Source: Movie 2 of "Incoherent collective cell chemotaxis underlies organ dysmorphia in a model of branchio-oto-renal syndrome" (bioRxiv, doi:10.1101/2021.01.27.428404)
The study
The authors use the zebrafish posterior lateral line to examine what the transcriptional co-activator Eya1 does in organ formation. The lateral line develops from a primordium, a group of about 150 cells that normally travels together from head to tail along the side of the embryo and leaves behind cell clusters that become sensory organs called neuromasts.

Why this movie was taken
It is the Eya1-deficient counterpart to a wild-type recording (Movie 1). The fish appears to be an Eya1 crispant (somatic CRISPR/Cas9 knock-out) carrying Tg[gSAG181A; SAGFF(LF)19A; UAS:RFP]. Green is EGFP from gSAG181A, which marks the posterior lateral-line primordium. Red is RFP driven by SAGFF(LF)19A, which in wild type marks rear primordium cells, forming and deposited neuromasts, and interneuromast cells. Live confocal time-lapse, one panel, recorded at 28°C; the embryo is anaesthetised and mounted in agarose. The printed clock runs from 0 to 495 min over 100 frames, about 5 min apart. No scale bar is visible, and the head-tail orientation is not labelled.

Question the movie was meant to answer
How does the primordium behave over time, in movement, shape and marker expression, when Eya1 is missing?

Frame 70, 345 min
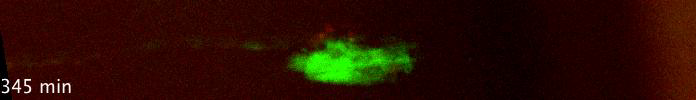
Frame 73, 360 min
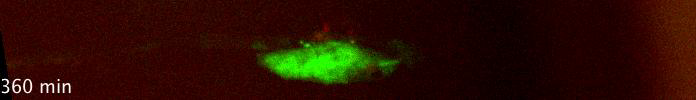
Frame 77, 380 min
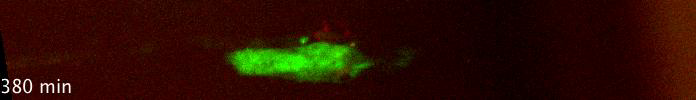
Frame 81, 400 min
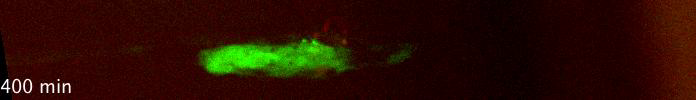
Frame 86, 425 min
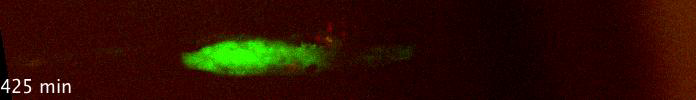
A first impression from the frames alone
The group returns in a lane beside its outbound track, not exactly along it. Seen: comparing the same axial positions, the returning body is centred below its outbound position by roughly half a body depth. The RFP specks and last trailing patches remain near the old line, so embryo drift does not readily explain the offset. The offset narrows later but does not clearly vanish. This corrects the summary's wording that it reverses along its earlier route. Inference: the group may be following the edge of the Cxcl12a stripe, another substrate, or the side to which it turned. The lower side cannot be named dorsal or ventral because orientation is unlabelled.

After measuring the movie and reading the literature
Reversing cell group returns beside its outbound track
In the one Eya1-deficient zebrafish filmed, the migrating lateral-line cell group slid to one side as it stalled, turned back, and returned up to about one cell width beside the line of cells it had left on the way out, drifting back towards that line later.

First, what could not be shown: this is one embryo and one reversal, with no other reversal to compare, no depth data and no chemokine image. Which cells lead the return is unresolved, and one test came out against my first reading.

The lateral-line primordium in this Eya1 crispant travels out, stalls and comes back. The first reader said that it returns beside its outbound track. That holds. At 12 of 12 comparable positions the returning body lies 15-29 px below the outbound body. Relative to the thin line of cells it left behind, it is centred 3 px above on the way out and 15 px below on the way back. All 31 return frames exceed the largest outbound value. Measured drift is about 4 px, though late registration is weak.

The offset is not a fixed lane. It peaks at frame 65 and halves by frame 100. Against the chain in the same frames, the tip itself comes closer, from 18-21 px to about 10 px, with a faint chain signal. Cells left behind the returning body also move towards the old line. The displacement is thus about one cell width at most, and less at the end.

The displacement begins while the group is stalled and rounded, before much backward travel. Two optical-flow methods find clockwise turning and shearing in frames 43-78; a synthetic slide gave no such signal. The simplest reading is that the group turns through its lower side and keeps to it. How it turns is open. Forward tracking shows the old front sinking below the rear. Backward tracking instead places the source of the returning lead in the lower rear of the stalled body, in 8 of 8 traces, of which only the two ending at frame 58 have small errors. A front-led fold-over is therefore no better supported than a lower flank sliding back past tethered cells.

Guidance by a stripe edge or another substrate is untested.

The authors report the U-turn as a kymograph with one spatial axis, which cannot show sideways position, and write that mutant migration ran along the myoseptum. A shift of a cell width refines that and does not contradict it. Fig. 3D at 300 min already shows the body below the line. A U-turn at an interrupted chemokine trail is described in the nearest paper opened. What is left as new is a modest measurement. Nuclear tracking through the turn, with depth and a stripe marker, would settle it.

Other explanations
Two routes of turning. (a) Lower flank or lower rear leads, sliding past cells held on the upper line, with the old front following round: about 40%. For: backward traces 8 of 8; shear exceeds rigid rotation (dV/dx 32-40 against -dU/dy 86-100 degrees); a lower-rear protrusion at f58-64. Against: late traces are unreliable. 
(b) Front-led doubling over: about 30%. For: the old front sinks below and reaches the rear. Against: backward traces, and the shrinking front-rear gap seen also in ordinary outbound frames (85 to 48-57 px). 
(c) Stripe edge, another substrate, or avoiding used ground as the main cause: about 10-15%. No ligand, nerve, muscle boundary or depth is imaged here; Fig. 4 shows a stripe only in other, fixed embryos. The late approach to the line counts against a separate lane. 
(d) Drift or roll: measured drift of about 4 px is too small; late registration is weak. 
(e) Projection: no depth data, so a contribution cannot be tested. (d) and (e) together about 10% as main cause.

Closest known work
Nearest opened: PMC1847803 (passages), which describes, citing Haas and Gilmour 2006 (not opened), a primordium at an interrupted SDF1 trail that doubles upon itself in a U-turn with its leading region staying in front. Same: reversal towards the head. Differs: interrupted trail; no sideways lane in passages read; here a front-led turn is not shown. 
PMC11459259 (passages): published version of this study, reports the U-turn only. 
PMC7688310 (passages): primordium channel between skin and somites; no return lane in passages read. 
PMC8631670, PMC4219781: listing only, not opened. 
Left as new: the measured sideways displacement in this one embryo, and its start before the reversal.

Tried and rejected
Threshold choice, repeated frames and measured drift do not remove the offset. My first reading that the tip keeps its distance to the end was withdrawn after same-block measurement. My first reading of a front-led U-turn was lowered after backward tracking. One flow run returned nothing and was replaced by a check. TV-L1 shear in single outbound blocks swung from -2.7 to +2.3 degrees per frame, so its per-block values are noisy.

